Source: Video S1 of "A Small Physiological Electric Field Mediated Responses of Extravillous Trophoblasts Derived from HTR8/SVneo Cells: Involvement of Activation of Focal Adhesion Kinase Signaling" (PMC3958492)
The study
The authors culture HTR-8/SVneo cells, an immortalized human first-trimester extravillous trophoblast line, in a thin chamber on the base of a dish. They pass a direct current through it via agar-salt bridges and ask how electric fields of physiological strength (100 to 200 mV/mm) affect cell shape, orientation, movement and signalling, including focal adhesion kinase.

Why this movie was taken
It is the live-cell example of cells cultured in the field, here 150 mV/mm. The image is a single grey light-microscope panel of apparently unlabelled cells, with no colour marker. There is no no-field control in this file. The caption says over 5 hours; the methods list images before exposure and at 1 to 5, 10 and 24 h. The file has 31 frames but only about 5 distinct images, and the exact time of each is not given. No clock, scale bar or field direction is visible in the frames supplied, and the text does not give the field direction for this view.

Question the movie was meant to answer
Do trophoblast cells change position or shape during exposure to a direct-current electric field, and if so, how?

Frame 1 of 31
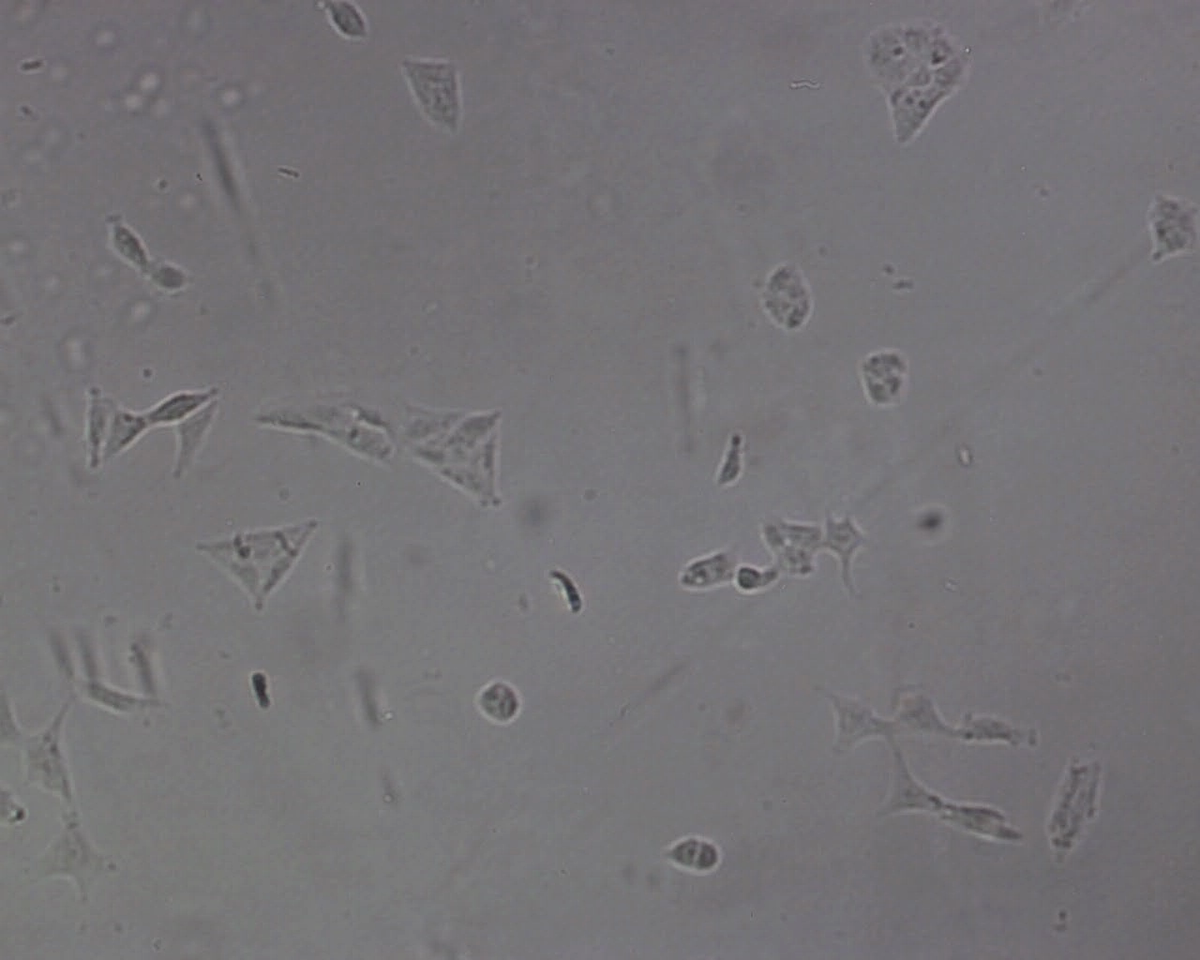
These are HTR-8/SVneo cells, a line derived from the extravillous trophoblasts that leave the placental villi and invade the uterine wall, so crawling is central to what they do. In such cells, actin polymerisation pushes out protrusions, integrin-based focal adhesions grip the substrate and signal through focal adhesion kinase, and myosin contraction pulls up the rear. The experiment asks whether a 150 mV/mm field can bias that machinery. In other cell types, fields of this size are thought to act mainly at the outer membrane, redistributing charged components or causing asymmetric ion flow (PMC4761929), which then polarises the cytoskeleton.

At the start, the cells are sparse and attached to differing degrees. Some single cells are spread into spindles or stars with drawn-out points, and several touch in short chains, where contacts could influence movement. The large triangular patches and the compact granular bodies are divided inside by pale seams into several lobes, so they are probably tight islands of several trophoblasts rather than giant single cells. The islands' pointed corners and straight or concave edges are the outline expected when shared contractile tension is held at a few adhesion sites. Low in the field, a teardrop body is split by one clear seam, probably two cells pressed together. Long axes point in various directions, so the population shows no obvious shared alignment. This is probably the pre-field or earliest state, and one image cannot reveal motility; without a control, later movement alone will not prove a field effect.

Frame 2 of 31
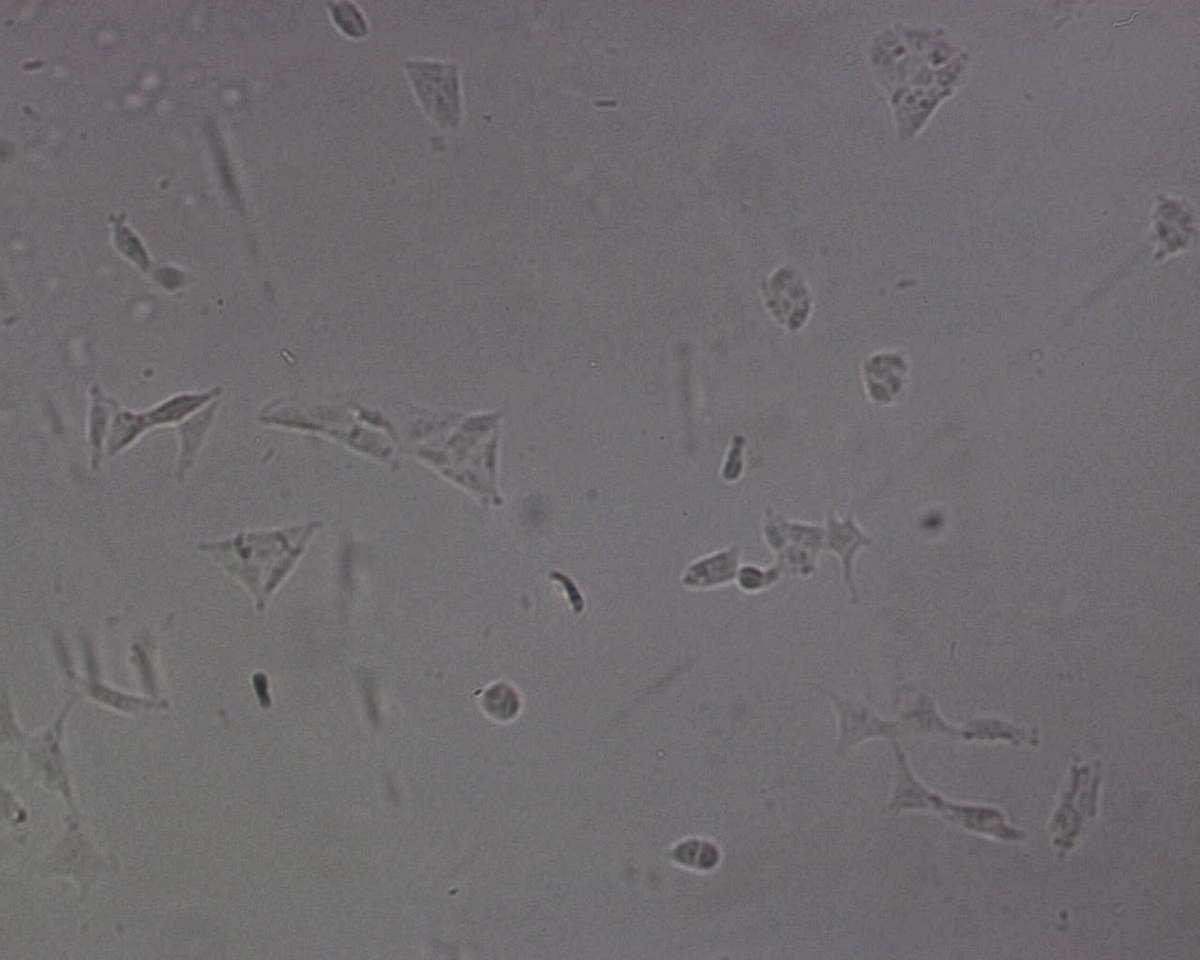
The trophoblasts are mostly holding their positions and shapes, remodelling their edges only slightly. The triangular islands keep the same pointed corners, and the chains keep their contacts, so their adhesions still appear to balance the contractile pull between them. The small whole-field offset also moves the fixed marks on the dish, so it is not migration.

Locally, a small elongated cell loses the pointed tip at one end, becoming blunter and slightly shorter, while the oval cell at the end of the central chain squares off beside its neighbour. These probably reflect minor retraction and protrusion, which crawling cells make with or without a field.

The long axes show no shared turn, so there is no visible directional response yet. If the 31 images are spread evenly over the 5 hours, only about ten minutes have passed, so little change is expected even if the field is already on. In cultured lymphatic endothelial cells, turning across a field of this strength builds up over 4 to 24 hours (PMC10761046).

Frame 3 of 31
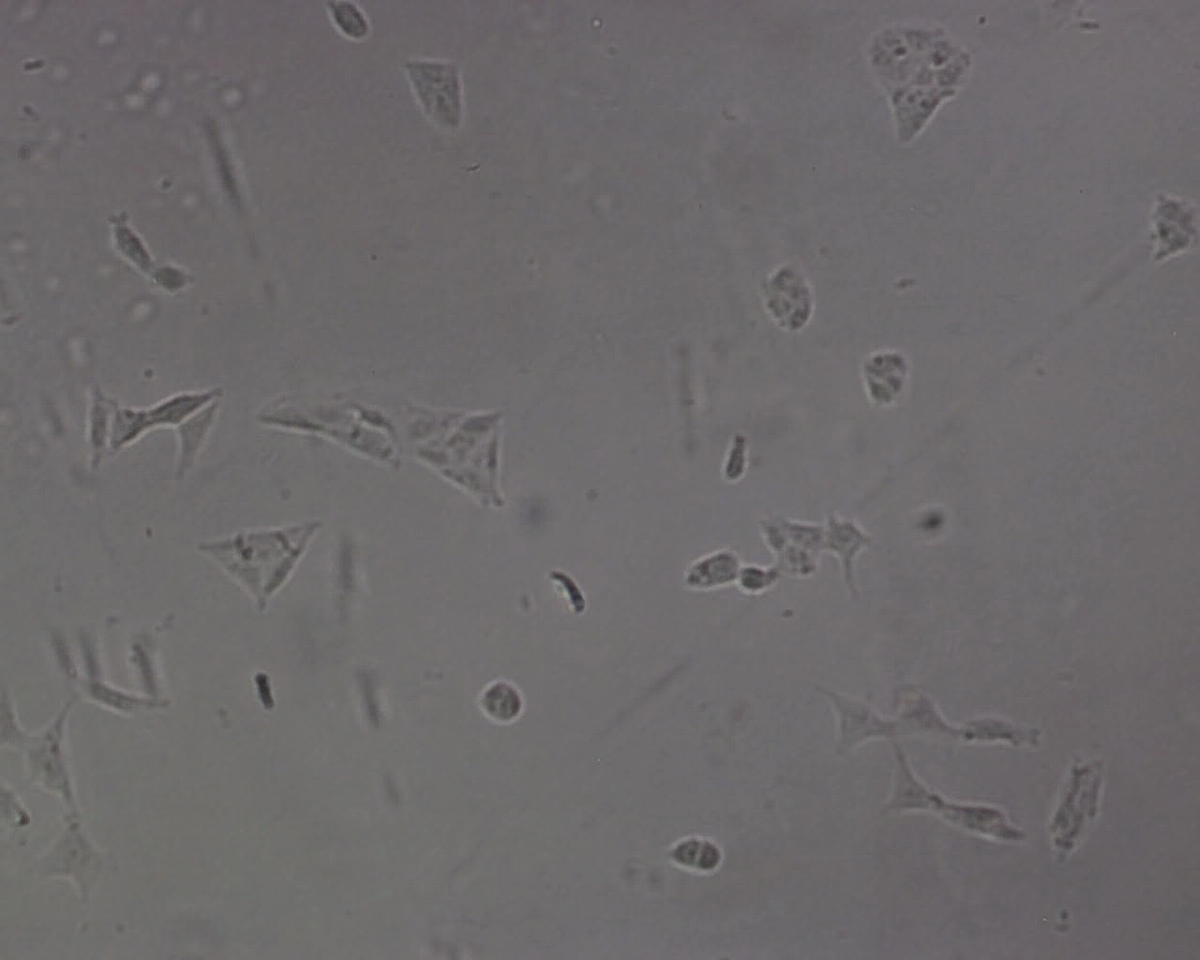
The trophoblasts are still nearly stationary, with no shared movement or turning of their long axes. The triangular islands keep the same corners, and the two multicellular chains on the right stay linked, so adhesion and contractile tension still appear balanced.

Only small edges change. The oval cell at the end of the central chain goes from squared to smoothly rounded again beside its neighbour, so the squaring I noted earlier looks like a passing fluctuation. Its opposite, free end has drawn in by a small amount, perhaps the start of a retraction. The small elongated cell, blunted earlier, shortens a little more, to roughly seven-eighths of its starting length, so that retraction is continuing rather than reversing. The lower cell of the isolated pair at upper left shows a short point on its free side, as brief actin-driven extension could produce.

The compact granular bodies, probably small islands, neither spread nor travel. If the images are evenly spaced, only about twenty minutes have passed, so this stillness does not show that the cells are insensitive to the field.

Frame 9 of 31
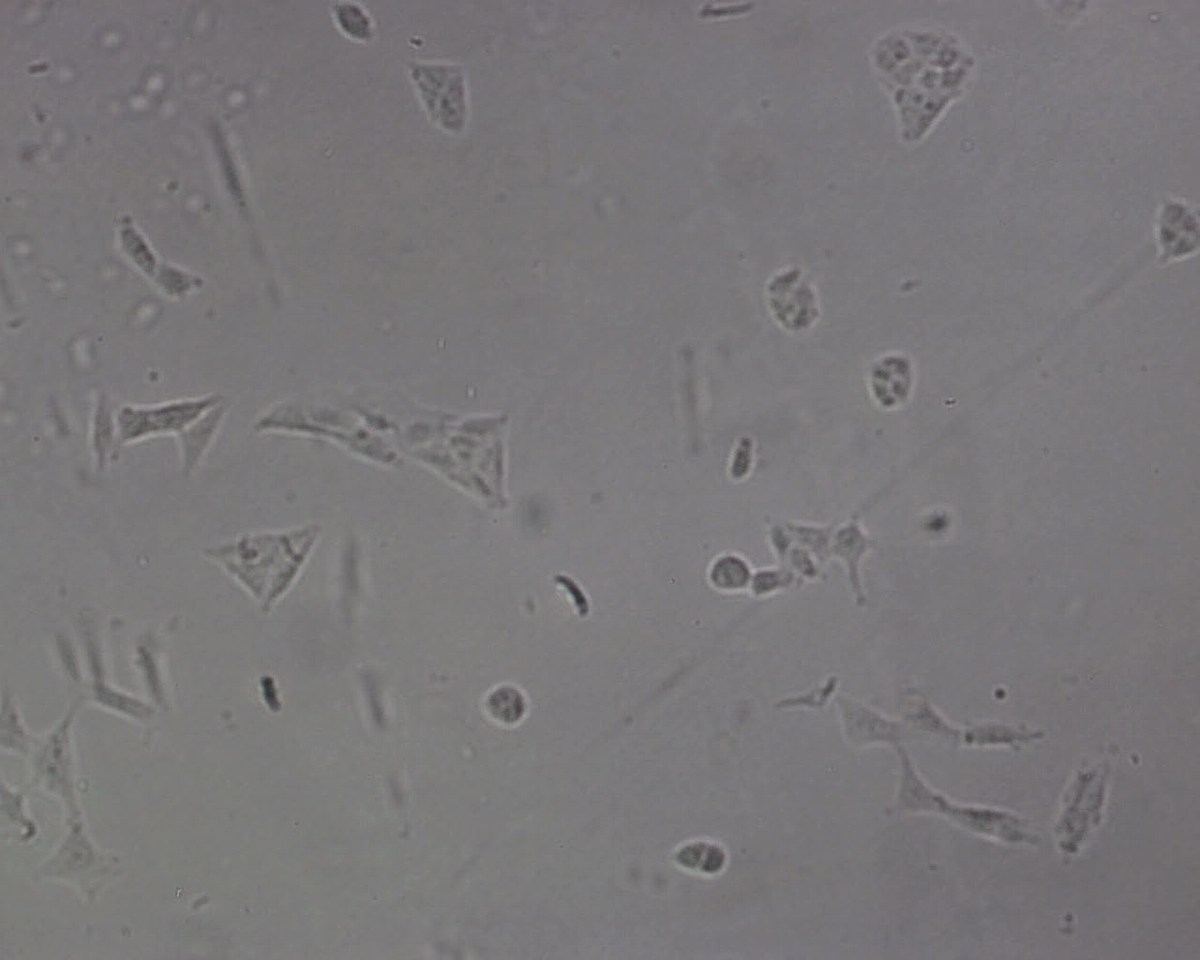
The trophoblasts are now remodelling individually while most of the population stays put. The oval cell at the free end of the central chain has rounded into a near-sphere with a bright rim. Its free end drew in steadily, image after image, while the cell stayed against its neighbour, which has changed from compact to flatter and more spread. Loss of substrate adhesion with cortical actomyosin contraction would produce this; mitotic entry is possible, but no chromosome plate or division is visible, and a gradual retraction of one end fits weakening adhesion at least as well.

Other cells spread or tighten. The lower cell of the upper-left pair lengthens outward. The arched cell in the left trio pulls in the pointed foot beside its narrow neighbour and fills in its waist, becoming a block. The pale cell of the lower-right chain begins to lose one corner, the small elongated cell shortens to a stub, and the multi-lobed body at the far right loses its ragged protrusions. The triangular islands keep their anchored corners, although the seams inside them shift, as expected if cells rearrange within a stable outline.

These changes point in different directions, so they suggest ordinary adhesion and protrusion turnover rather than field-guided alignment. The thin forked object newly beside the lower-right chain lay near the isolated round cell one image earlier, too far to have crawled, so it is probably drifting debris rather than a migrating cell.

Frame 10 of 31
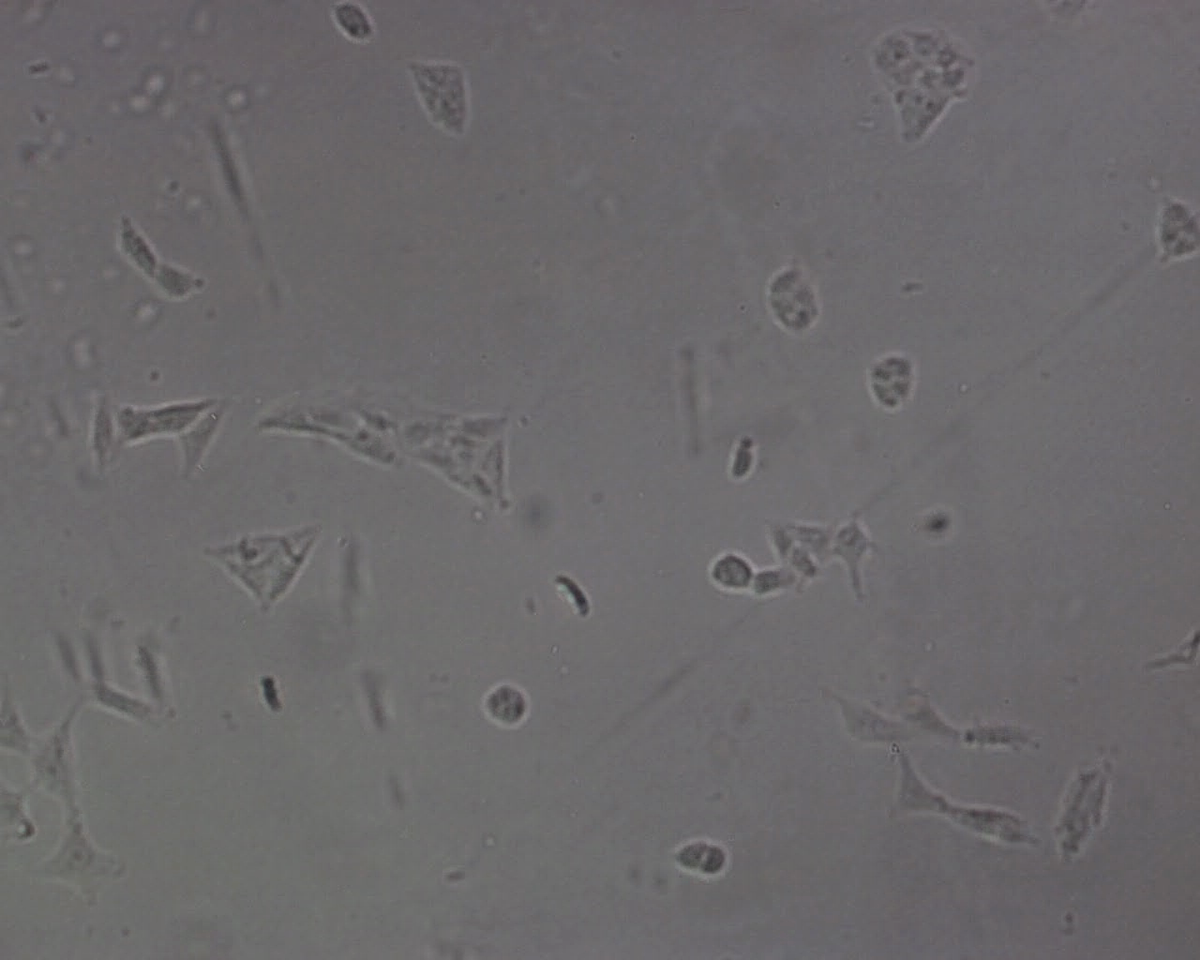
The attached trophoblasts still hold their ground, with small adjustments at individual edges and no common direction of travel or turning. The triangular islands keep their pulled-out corners, so their anchoring adhesions are probably still resisting contractile tension. The rounded cell at the end of the central chain has neither divided nor detached. It looks slightly more angular against its neighbour, which gives no support for mitosis but does not exclude it.

In the lower-right group, the pale spread cell continues to lose one of its two free corners, leaving a single tapered end. This fits release of one adhesion site while another holds. It stays joined to the triangular cell below by the same thin neck; a refractile speck lying over that neck appears only in this image, so it is probably floating debris and not a change in the contact.

The forked object has shifted several cell lengths to the field edge with its shape almost unchanged, supporting passive drift in the medium rather than crawling or electrotaxis.

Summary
Trophoblasts crawl by coupling actin-driven protrusion, integrin adhesion and myosin contraction; a field could bias this cycle by polarising the membrane or its signalling. The file holds 31 distinct images, so if they are evenly spaced over the 5 hours in the caption each step is about ten minutes. In frames 1 to 3, the sparse cells and islands kept their positions, contacts and corners; a small elongated cell shortened and the free end of the central chain began to draw in. Larger remodelling appears between frames 3 and 9. The end cell of the central chain rounded against its spreading neighbour, the lower cell of the upper-left pair lengthened, the arched cell of the left trio pulled in its foot and filled its waist, and the pale cell of the lower-right chain began losing a corner. Frame 10 adds only small changes. Later, the rounded cell spread again without dividing and the central chain drew together into a compact group, its star-shaped cell losing its long process. Near frames 21 to 23, a triangular cell at lower left broke contact with the cell above it. By frame 31 the small elongated cell had extended thin processes from both ends. The triangular islands kept their broad outlines throughout. Adhesion probably restrained most cells while individuals remodelled locally.

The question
The movie answers this partly. Several cells clearly changed shape, but most barely changed position relative to fixed marks on the dish, even by frame 31. The main exception is the end cell of the central chain, whose free end moved inward by roughly two-thirds of the cell's starting length as the cell joined its neighbours. I saw no common direction of travel, and long axes did not visibly converge on one orientation. Because the field direction is unknown, I cannot test alignment along or across it. In lymphatic endothelial cells, alignment across a field is partial at 4 hours and keeps growing to 24 hours (PMC10761046), so a slow response in trophoblasts could outlast this recording. Without a no-field control, the remodelling cannot be attributed to the field.

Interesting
First, the chain-end cell draws in its free end steadily over frames 3 to 9, rounds, then spreads again closer to its neighbours without dividing. Retraction followed by re-adhesion, with cell-cell contact kept, fits this better than mitosis. I am confident of the sequence, not its cause. Imaging labelled paxillin, cadherin and chromatin would separate weakening substrate adhesion from a pull by the neighbours.

Second, the compact teardrop body low in the field is split by a clear seam from frame 1 to frame 31. It is probably two cells held together, perhaps a daughter pair that has not spread, since the halves neither part nor merge. Confidence is moderate; nuclear and membrane dyes would decide between this and one binucleate or vacuolated cell.

Third, the large triangular patches keep their corners while their internal seams shift. They are probably tight islands whose cells rearrange inside a shared, tensed outline, while single and chained cells remodel more freely. Cohesion may therefore limit the response, though folds or vacuoles could imitate seams. Membrane and cadherin labels would count the cells; comparing islands with single cells, with the field on and off and with and without FAK inhibition, would test whether cell-cell or substrate adhesion sets the limit.

